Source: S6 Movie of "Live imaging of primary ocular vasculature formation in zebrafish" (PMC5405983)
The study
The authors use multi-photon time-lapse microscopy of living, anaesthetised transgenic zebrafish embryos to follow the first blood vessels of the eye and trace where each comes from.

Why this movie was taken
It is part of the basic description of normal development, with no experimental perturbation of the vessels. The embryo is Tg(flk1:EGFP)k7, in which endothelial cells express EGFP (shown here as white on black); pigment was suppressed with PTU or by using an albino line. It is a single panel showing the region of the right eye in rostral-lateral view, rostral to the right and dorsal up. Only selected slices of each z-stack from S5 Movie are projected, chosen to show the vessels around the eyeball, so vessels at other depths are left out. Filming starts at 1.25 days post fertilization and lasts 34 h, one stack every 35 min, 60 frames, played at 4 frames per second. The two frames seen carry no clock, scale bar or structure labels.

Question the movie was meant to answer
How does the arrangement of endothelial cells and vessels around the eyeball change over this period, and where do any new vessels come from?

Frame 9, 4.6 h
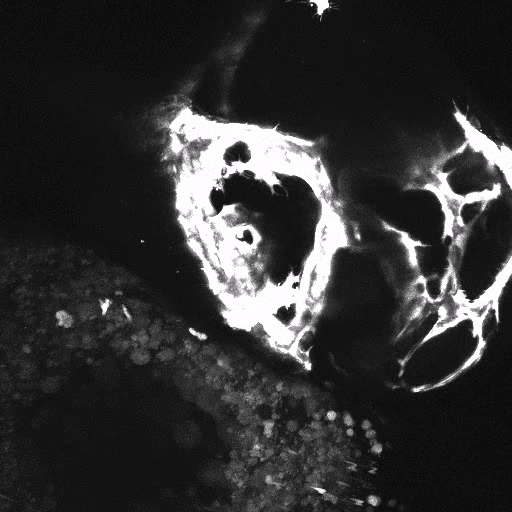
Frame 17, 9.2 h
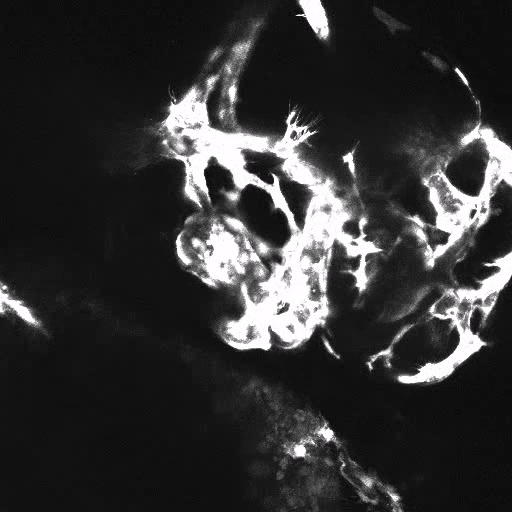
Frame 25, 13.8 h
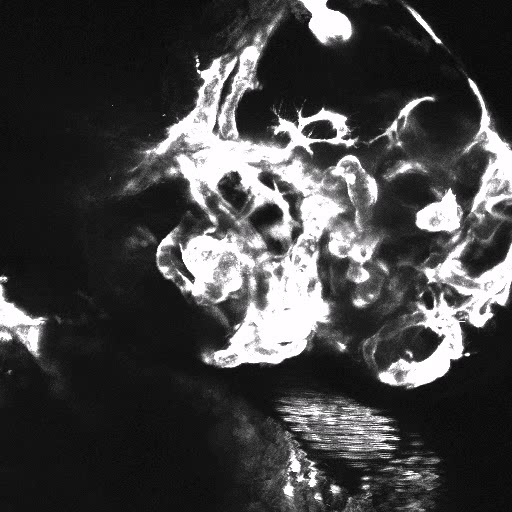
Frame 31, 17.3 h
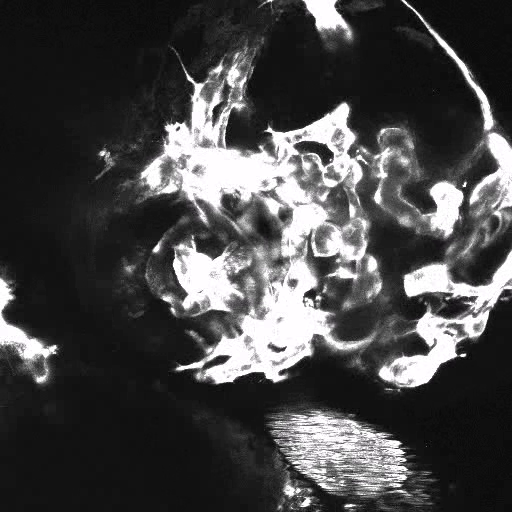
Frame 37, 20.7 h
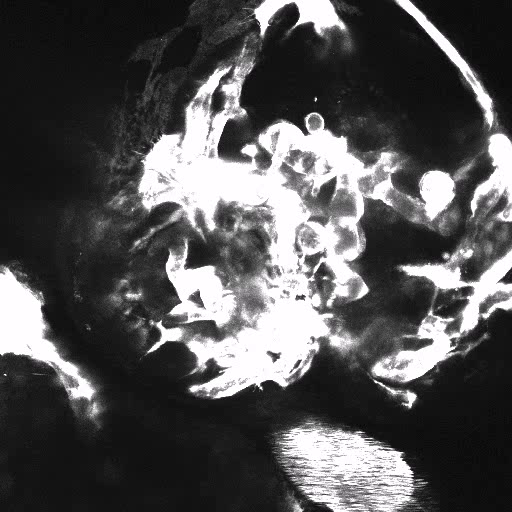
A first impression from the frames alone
Faint, separate, aligned cells precede a continuous bright vessel along the rostral-dorsal arc. At 5.8-8.6 h weakly EGFP-positive segments lie end to end with gaps between them along this arc. The part nearest the rostral network brightens first, and by about 13-16 h one smooth bright vessel follows the same path. This could be cells assembling in place or migrating in single file and then raising flk1 expression, rather than a tip sprouting from a parent. It bears directly on where vessels come from, and the notes do not describe it. A tilted vessel gradually entering the chosen slices could give the same sequence.

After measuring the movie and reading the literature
Head vessel closes from two bright ends
Faint cells do drift near the path of a new head vessel, but in this one embryo the vessel itself filled in from two bright segments that met, and none of the four faint cells followed was seen to become part of it.

What cannot be tested comes first: with one colour and no raw depth stacks, nobody can show from these movies whether a faint cell joined the vessel. The first reader saw faint, separate cells lined up where a bright vessel later runs, and suggested that cells assemble in place and then raise their reporter. The cells are real. Their conversion into the vessel is not supported.

From about 5.2 h weak spindle-shaped cells appear above the rostral network, clearly over background, roughly in file at 5.8-6.3 h. Of four tracks followed, all four lie off the finished vessel's centreline, by 10-42 pixels, and none reaches vessel brightness. One moves away, one fades beside the lower bright tip, and one stays dim and separate after closure. Two do come closer with time, which counts against me, and early identities are uncertain.

The vessel has its own history. A bright segment rises from the rostral network at 6.3-8 h and then stalls. At about 11-12 h a second segment becomes visible near the top of the frame and its front moves down. The unfilled stretch falls from 99 pixels at frame 21 to zero at frame 28. The first reader's "nearest part brightens first" is right for the lower piece; the rest fills from the other end.

One result speaks against simple sprouting. The upper segment starts as small weak pieces, peak 41-43 at frames 20-21, and reaches 243 by frame 24; the lower one also starts dim in S5. A thin tip arriving, a rise in reporter or entry into focus would each do this. These pieces could not be traced to the earlier cells.

S5, the same recording with all slices, shows the same two fronts and gap. That rejects slice selection in S6, but not movement into the whole stack, nor a very thin link lost in S5's clipped blacks.

Neighbouring vessels grow in the ordinary way. On the near side a bright sprout with filopodia descends and joins the eye network at frame 31. In a different embryo, S3, two parallel bars descend from the dorsal apex without a file of faint cells. I infer that the arc is the opposite-side partner, perhaps a mesencephalic vein.

The paper does not discuss the arc or the faint cells; Fig 7 shows the arc unlabelled and Fig 8 crops tightly to the eye. Growth of two vessels towards each other is known nearby, for PMBC and CrDI. What is left as new is one more vessel closing this way, in one embryo: most likely ordinary growth with bystander cells.

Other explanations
1. Early faint cells assemble in place or migrate in file and then raise flk1 (first reader). For: aligned at f11-12; two of four approach the arc; weak pieces on the arc do brighten at f20-24. Against: 4 of 4 off the final path, 0 of 4 brighten, one moves away, one fades, one persists separately. About 12%.
2. A tilted, already formed vessel drifts into view. For: S6 is a slice subset; the upper piece appears inside the frame and brightens. Against: same sequence and timing in S5, moving front opposite a stalled one. Drift into the whole S5 stack was not testable without raw z. About 12%.
3. One tip cell extends along the whole arc. Against: two fronts, the lower stalled for about 7 frames while the upper advances. Under 5%.
4. Identity of the faint cells: non-vascular motile cells (neural crest or pigment lineage, macrophages, skin) with weak reporter or natural fluorescence, or weak endothelial precursors. Not testable in one channel; cannot tell.

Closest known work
Nearest opened: PMC4406013 (passages), zebrafish ocular vasculature: PMBC and CrDI grow towards each other and connect, and ventral PMBC extensions are a trail of individual migrating endothelial cells. Same: two-ended joining, and trails of single cells near the eye. Differs: other vessels, 20-23 hpf. Left as new: only that this unlabelled dorsal arc also closes from two fronts, in one embryo.
PMC7840183 (opened, passages): DLV sprouts before 46 hpf, with MsV and MCeV as neighbours; no faint cells or two-ended closure in passages read.
PMC13078597 (opened, passages): MCeV cells photoconverted at 43 hpf later lie in DLV, MsV and their junctions; a dorsal endothelial source, not this closure.
PMC8977097 and PMC8380458 (abstracts only): anastomosis of zebrafish sprouts. PMC4468421 (abstract only): angioblasts coalescing at the midline, the alternative kind of event.

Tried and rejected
A direct S5/S6 pixel correlation failed to run and was replaced by a kymograph of the same arc in both. Blob tracking can swap faint cells at f10-13, so early single-cell speeds are not claimed. An earlier draft said no faint object brightens; a check shows weak pieces on the arc at f20-21 that do, so the claim is now limited to the four tracked cells. Searches for mesencephalic-vein closure or xanthophore autofluorescence gave no direct match. No pixel size is given, so distances stay in pixels.

